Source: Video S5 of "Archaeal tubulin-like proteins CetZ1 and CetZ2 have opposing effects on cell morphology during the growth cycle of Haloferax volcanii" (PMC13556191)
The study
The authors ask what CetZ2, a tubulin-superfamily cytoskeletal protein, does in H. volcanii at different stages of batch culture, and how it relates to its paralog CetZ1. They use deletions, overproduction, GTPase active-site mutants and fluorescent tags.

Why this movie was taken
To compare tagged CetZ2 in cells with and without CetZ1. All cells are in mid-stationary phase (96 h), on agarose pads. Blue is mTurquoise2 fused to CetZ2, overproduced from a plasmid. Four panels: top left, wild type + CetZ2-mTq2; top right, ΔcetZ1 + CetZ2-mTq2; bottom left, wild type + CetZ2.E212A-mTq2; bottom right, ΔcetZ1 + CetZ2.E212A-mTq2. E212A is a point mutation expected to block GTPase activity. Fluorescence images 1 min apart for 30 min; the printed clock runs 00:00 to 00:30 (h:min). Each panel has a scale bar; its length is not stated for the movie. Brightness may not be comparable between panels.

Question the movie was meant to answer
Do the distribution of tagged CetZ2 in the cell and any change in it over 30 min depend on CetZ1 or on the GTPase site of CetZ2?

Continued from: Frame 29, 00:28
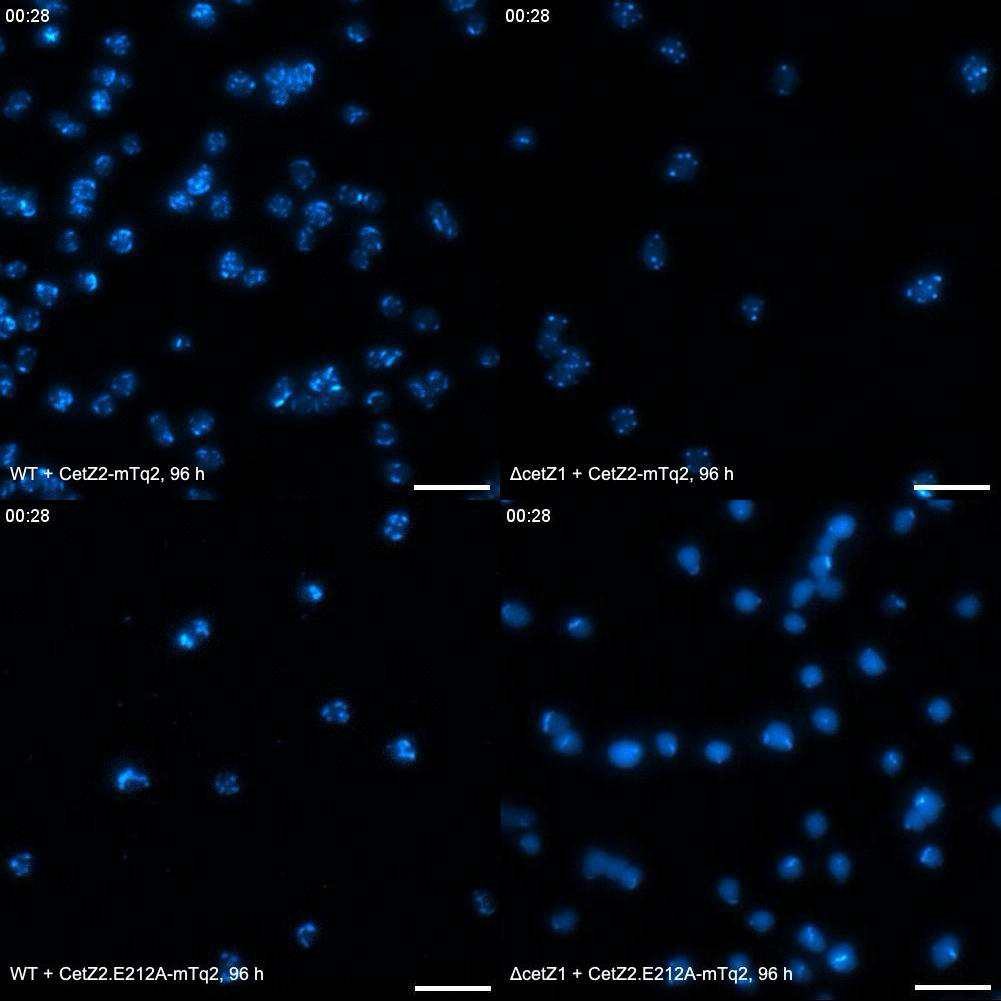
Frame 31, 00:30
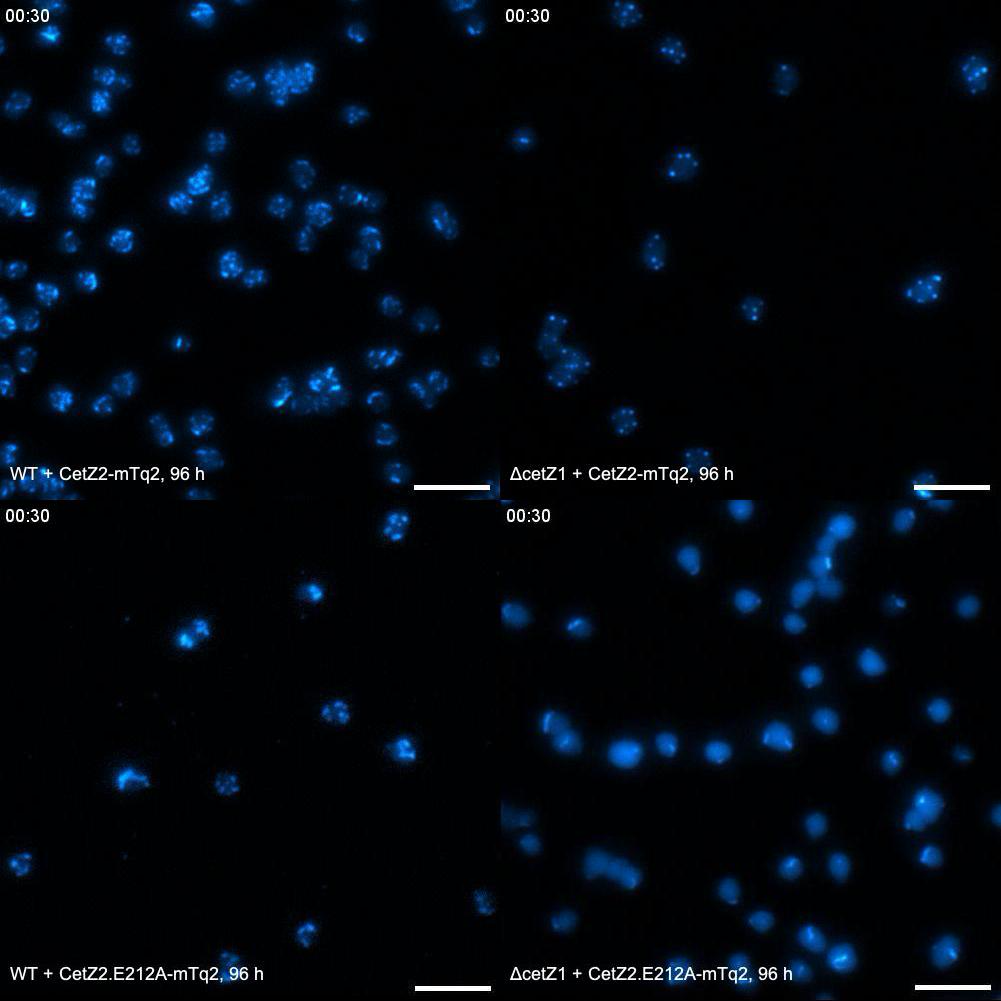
CetZ2 in wild-type cells is still remodelling at the end of the half hour, though only modestly over these two minutes. In one round cell, a bright CetZ2-mTq2 bar near the edge loosens by 00:29 into a curved set of patches. The cell whose bright patch flattened by 00:28 keeps its rim arc over a haze and does not regain a compact patch. Paired bars at the contact of two cells and bars in the crowded group persist, keeping labile and longer-lived assemblies side by side.

CetZ2 puncta without CetZ1, E212A clusters in wild type, and the bars of the mutant without CetZ1 do not visibly change. Either loss alone therefore leaves CetZ2 in nearly fixed clusters, while losing both leaves most of it diffuse, with bars that lengthened early in a few cells but were not seen to break down. If E212A only stabilized polymers, its diffuse state without CetZ1 would be unexpected; it probably also assembles poorly alone. CetZ1 might help by co-assembling with CetZ2 or indirectly, through the envelope, which this movie cannot distinguish.

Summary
CetZ2 in stationary-phase *H. volcanii* behaves as a self-assembling cytoskeletal protein whose form and turnover depend on its partner and its GTPase site. In wild type, CetZ2-mTq2 forms foci, streaks, bars and rim arcs that rearrange within minutes. By 00:08, parallel streaks appeared in one cell and a new bar formed in another. A thick cluster split into foci from 00:10, made a band across the cell by 00:16 and rim arcs by 00:20. One cell's bright rim patch flattened into an arc over haze by 00:28 with its total signal unchanged. Other bars persisted, so stability varies. Subunit exchange, or bundling and separation of short filaments, probably underlies this.

Without CetZ1, CetZ2 forms compact puncta that keep their arrangement from 00:00 to 00:30. CetZ2.E212A in wild type forms similarly lasting foci and thick patches. Without CetZ1, the mutant is mostly diffuse, with spots and bars in many cells; a few bars lengthened, mainly in the first 12 minutes, and then persisted.

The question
Both the distribution of CetZ2 and its fast change over 30 minutes depend on CetZ1 and on the GTPase site. The fine pattern within a cell correlates only about 0.3 with itself after 30 minutes in wild type, but 0.85 without CetZ1 and 0.93 for E212A in wild type. The double condition gives 0.95, though its pattern is mostly the diffuse cell body. In the paper's companion recordings, wild-type patterns also change at 96 h but hardly at 72 or 120 h, so growth stage matters too. The movie answers clearly for visible patterns, but only partly for mechanism. It cannot show whether CetZ1 acts directly, whether fixed clusters exchange subunits, or whether GTP hydrolysis itself was blocked. Wild-type fluorescence also rose by about a third, against changes of about 10% or less elsewhere; synthesis, tag maturation or focus could explain this. Overproduction, the tag, few cells in two panels and unknown expression levels limit the comparison, and chromosomal CetZ2, presumably still present, could co-assemble with the tagged protein.

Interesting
First, CetZ2 may borrow its dynamics from CetZ1. A companion recording shows tagged CetZ1 remodelling with or without CetZ2, and its GTPase mutant staying fixed in both, whereas CetZ2 here needs CetZ1. In plant chloroplasts, FtsZ1 similarly speeds the otherwise slow subunit turnover of FtsZ2 (PMC8142252). I am confident of the asymmetry, but co-assembly is a guess. Two-colour imaging and photobleaching of shared bars would test it.

Second, CetZ2 puncta without CetZ1 hold their positions for 30 minutes, which suggests attachment to the envelope or another large structure rather than free diffusion. Their stability is clear; anchoring is moderately likely, because large aggregates could also be immobile. Single-particle tracking, TIRF and cryo-electron tomography could separate these.

Third, E212A without CetZ1 can extend bars: one edge spot about doubled in length by 00:12, and another cell's clump narrowed into a bar. Assembly may be limited by nucleation, with CetZ1 normally supplying nuclei. Cells settling or rolling could mimic growth, so this is tentative. Titrating E212A levels, restoring CetZ1 during imaging and testing purified proteins for seeded polymerization would help.

